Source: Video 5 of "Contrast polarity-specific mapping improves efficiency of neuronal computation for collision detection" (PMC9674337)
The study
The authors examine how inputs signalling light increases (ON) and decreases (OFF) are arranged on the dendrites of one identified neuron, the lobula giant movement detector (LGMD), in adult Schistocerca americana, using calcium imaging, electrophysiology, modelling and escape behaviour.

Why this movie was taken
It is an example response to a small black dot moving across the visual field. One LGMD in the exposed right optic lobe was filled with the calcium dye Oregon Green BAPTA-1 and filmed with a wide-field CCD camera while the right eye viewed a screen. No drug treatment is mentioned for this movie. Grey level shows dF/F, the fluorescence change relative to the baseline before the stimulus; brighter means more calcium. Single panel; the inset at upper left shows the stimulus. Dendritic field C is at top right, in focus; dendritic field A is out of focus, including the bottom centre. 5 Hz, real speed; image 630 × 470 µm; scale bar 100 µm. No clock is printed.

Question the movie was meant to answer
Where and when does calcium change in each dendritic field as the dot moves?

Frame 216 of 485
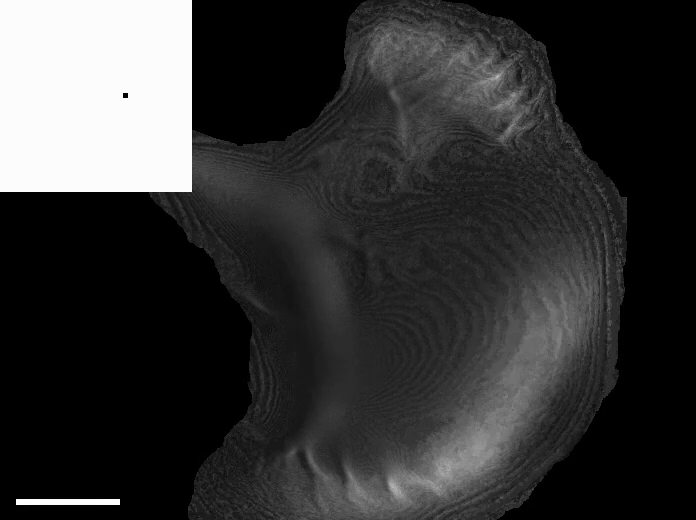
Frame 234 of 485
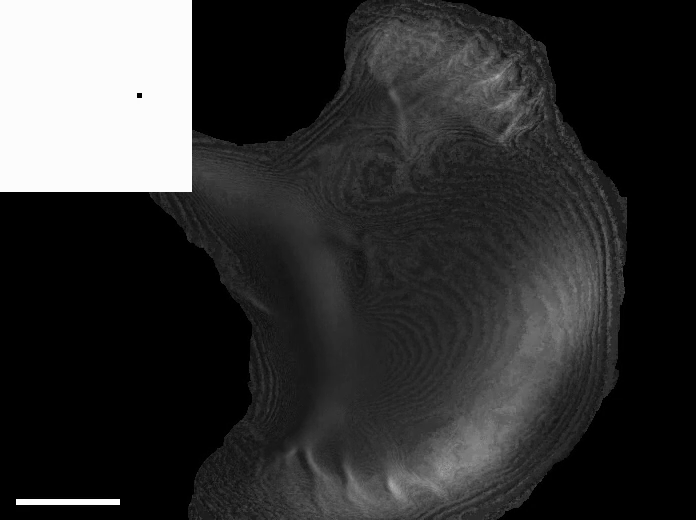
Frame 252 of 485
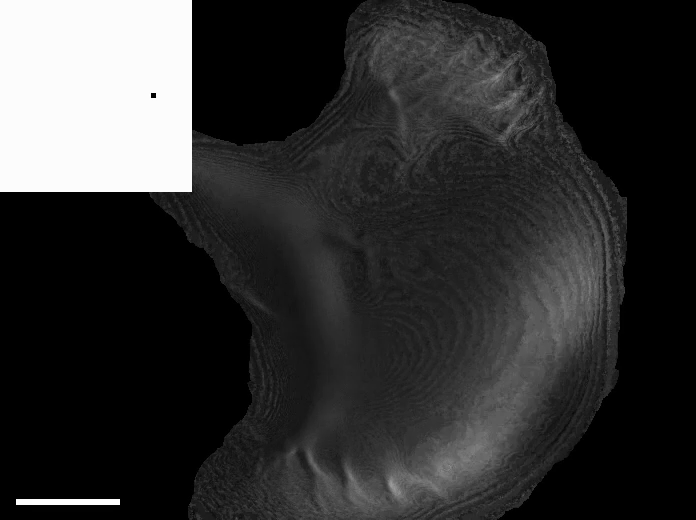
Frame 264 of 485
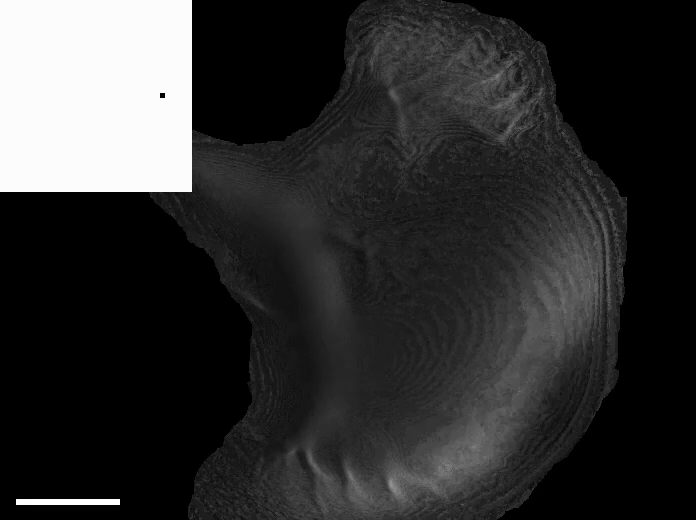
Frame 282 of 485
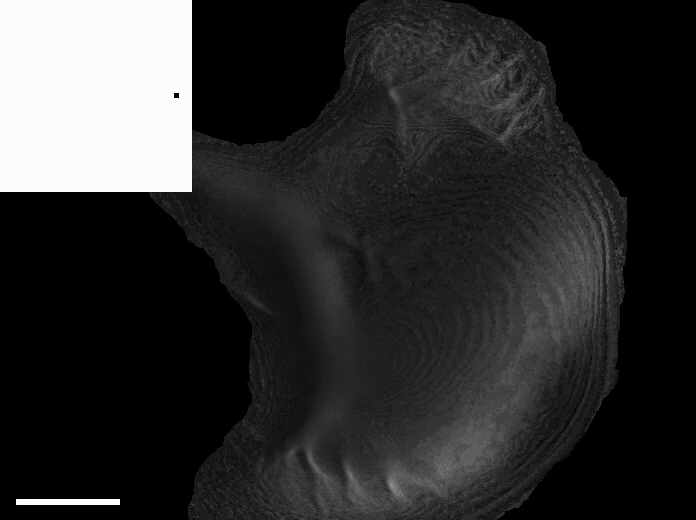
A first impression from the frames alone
Field A's travelling calcium front slows, weakens and stops while the dot keeps moving steadily. Seen: the active front moves round the fan at very roughly 65-125 µm/s (frames 114-216). It then slows to about a third or less of that and stops by about frame 252-264, although the inset dot keeps taking equal steps until it exits near frame 302-318. Inference: retinotopic OFF afferents alone predict continued travel. Candidates are a compressed map (less dendrite per degree), mapped dendrites that lie deeper or out of view, lateral inhibition running ahead of the dot, or weaker stimulation near the screen edge. Flat-screen geometry with a centred eye should slow and weaken the start of the sweep as much as the end. The early response was already strong and mobile, so geometry alone is a poor explanation unless the eye was off-centre.

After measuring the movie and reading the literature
Calcium wave slows because flat screen distorts angles
As a dot crosses a flat screen, the patch of active dendrite in one grasshopper collision neuron moves slowly, then fast, then slowly and faintly; the change in speed is what a dot at constant screen speed should produce when seen from about 20 mm away, so it need not reflect a special property of the neuron.

First, what could not be tested: eye position and screen size for this animal are not documented, and there is no reversed sweep, so the cause below is inferred from fits to 2 sweeps in 1 animal.

The LGMD collects OFF signals on its field A fan in an ordered map of the visual field, so a moving dot should draw a patch of calcium across the fan. The first reader saw that patch slow, fade and stop while the dot kept taking equal steps, and suspected a compressed map or inhibition running ahead of the dot.

The late slowing is real, but it is half of the pattern. Each image is held for six file frames. After removing the slow calcium decay, the site of new calcium moves at 49, 75, 87 and then 47 µm/s as the dot crosses. The start is as slow as the end. The bright edge seen by eye stalls by about frame 261, but a simulated patch moving at constant speed with the same decay and amplitudes also stalls. In the real data new calcium creeps on to about frame 255, then fades close to the detection limit.

A slow-fast-slow sweep is what a flat screen close to an eye produces. In the loom movie the inset square grows as one over time to collision, which puts the eye 42-50 inset pixels from the screen. The dot moves equal distances per image, so its angular speed falls toward both edges. An arctangent with distance left free returns 48-55 pixels; the stated 20 mm and the sister paper's 79 mm screen predict 48. Against angle, with the centre fitted, Video 5 is straight to 2.7 µm with no late compression, which meets the first reader's refutation test. Video 6, a white dot in the same animal, is also slow-fast-slow, though milder (44, 50, 70, 54 µm/s).

Evidence against: no single eye position straightens both movies. Video 5 wants about 86, Video 6 93-97. If the eye was exactly centred, a mild map gradient remains in Video 5 (4.39 to 2.88 µm/deg) but hardly in Video 6. Nor does geometry account for the lopsided brightness: at 45 degrees, 33 late against 75 early, or 9 against 38. Normalising inhibition is known upstream, but focus, dye, foreshortening and eye offset could all contribute, and one direction cannot separate them.

The paper reports the sweep and its position correlation, but Fig 4E ends at 5 s, before most of the slow phase, and I found no mention of the slowing. I judge the slowing a display-geometry effect (0.85); the fading asymmetry is seen but unexplained.

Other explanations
1. Compressed map. For: with the eye centred at 95.5, Video 5 slope declines by about a third, and the needed eye offset is not documented. Against: with the centre free Video 5 is linear to 2.7 µm; Video 6 at 95.5 shows no late compression (3.17 against 3.04 and 2.84 µm/deg). Main cause of slowing 0.1; mild contribution 0.3.
2. Inhibition or adaptation fading the late response. For: influx falls from 169 to 64 between 5.0 and 6.0 s, just after field C and spike-zone influx peak at 4.6-4.8 s; Zhu et al. 2018 describe normalising/global presynaptic inhibition; late/early amplitude at 45 degrees is 33/75 in Video 5 and 9/38 in Video 6. Against: influx rebounds to 83 at 6.6-6.8 s; in Video 6 at 15 degrees late is not weaker (33 against 30). Share in the FADING 0.4; in the slowing 0.05.
3. Dendrites deeper, out of focus or less sensitive at the far end. For: field A is out of focus, and stained field A continues to the upper right beyond the active band (over Video 7). Against: it does not predict the slow start. Share in the fading 0.4.
4. Oblique screen edge: smaller, perhaps dimmer dot. For: by cosine-squared foreshortening a 5 px dot spans about 6 degrees at centre and under 2 at the edge (calculated). Against: near symmetric, while amplitude is not. Share in the fading 0.5.
5. Blur and slow decay making the visible edge stall: shown in simulation to contribute to the apparent stop.
The causes of fading overlap; none was tested directly.

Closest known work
Nearest, opened: PMC9674337 (source). Same movie; reports the sweep and its strong position correlation, not its speed profile. What is left as new is only the speed profile and its geometric account, plus a lopsided brightness in one animal.
PMC5997271, Zhu et al. 2018 (opened, passages): same neuron, same type of projector screen (25 mm away, 79 x 79 mm). Retinotopic activation, broad activation by small translating squares, normalising/global inhibition; head rotated 90 degrees so horizontal screen motion runs along the dorsal-ventral eye axis. No front-speed analysis in the passages read.
PMC5947989, Dewell and Gabbiani 2018 (opened, passages): states precise retinotopy of field A, citing Peron 2009, Zhu and Gabbiani 2016 and Krapp and Gabbiani 2005; these three did not appear in my searches and were not read, so they may already hold map spacing or sensitivity data.
PMC5075876, Rind et al. 2016 (abstract only): lateral connections among the afferents.

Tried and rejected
Half-maximum arrival time along the arc: beyond about 350 µm blur makes sites rise together and the front seems to accelerate, so I used deconvolved influx; this raw measure does not itself show the late slowing. Decays of 2.5-5 s all favoured the arctangent. The first inset tracking failed because the dark surround was counted and was redone. Video 7 raw dF/F: drift bands and weak field A, not usable. Saturation: file pixels reach 249-255 and clipping at the midsweep peak was not excluded; it would not move the late front. Cosine-squared foreshortening as the sole cause of the amplitude profile: rejected, the fading is lopsided. One shared eye position for both movies: neither 85.8, 95.5 nor 100 straightens both.

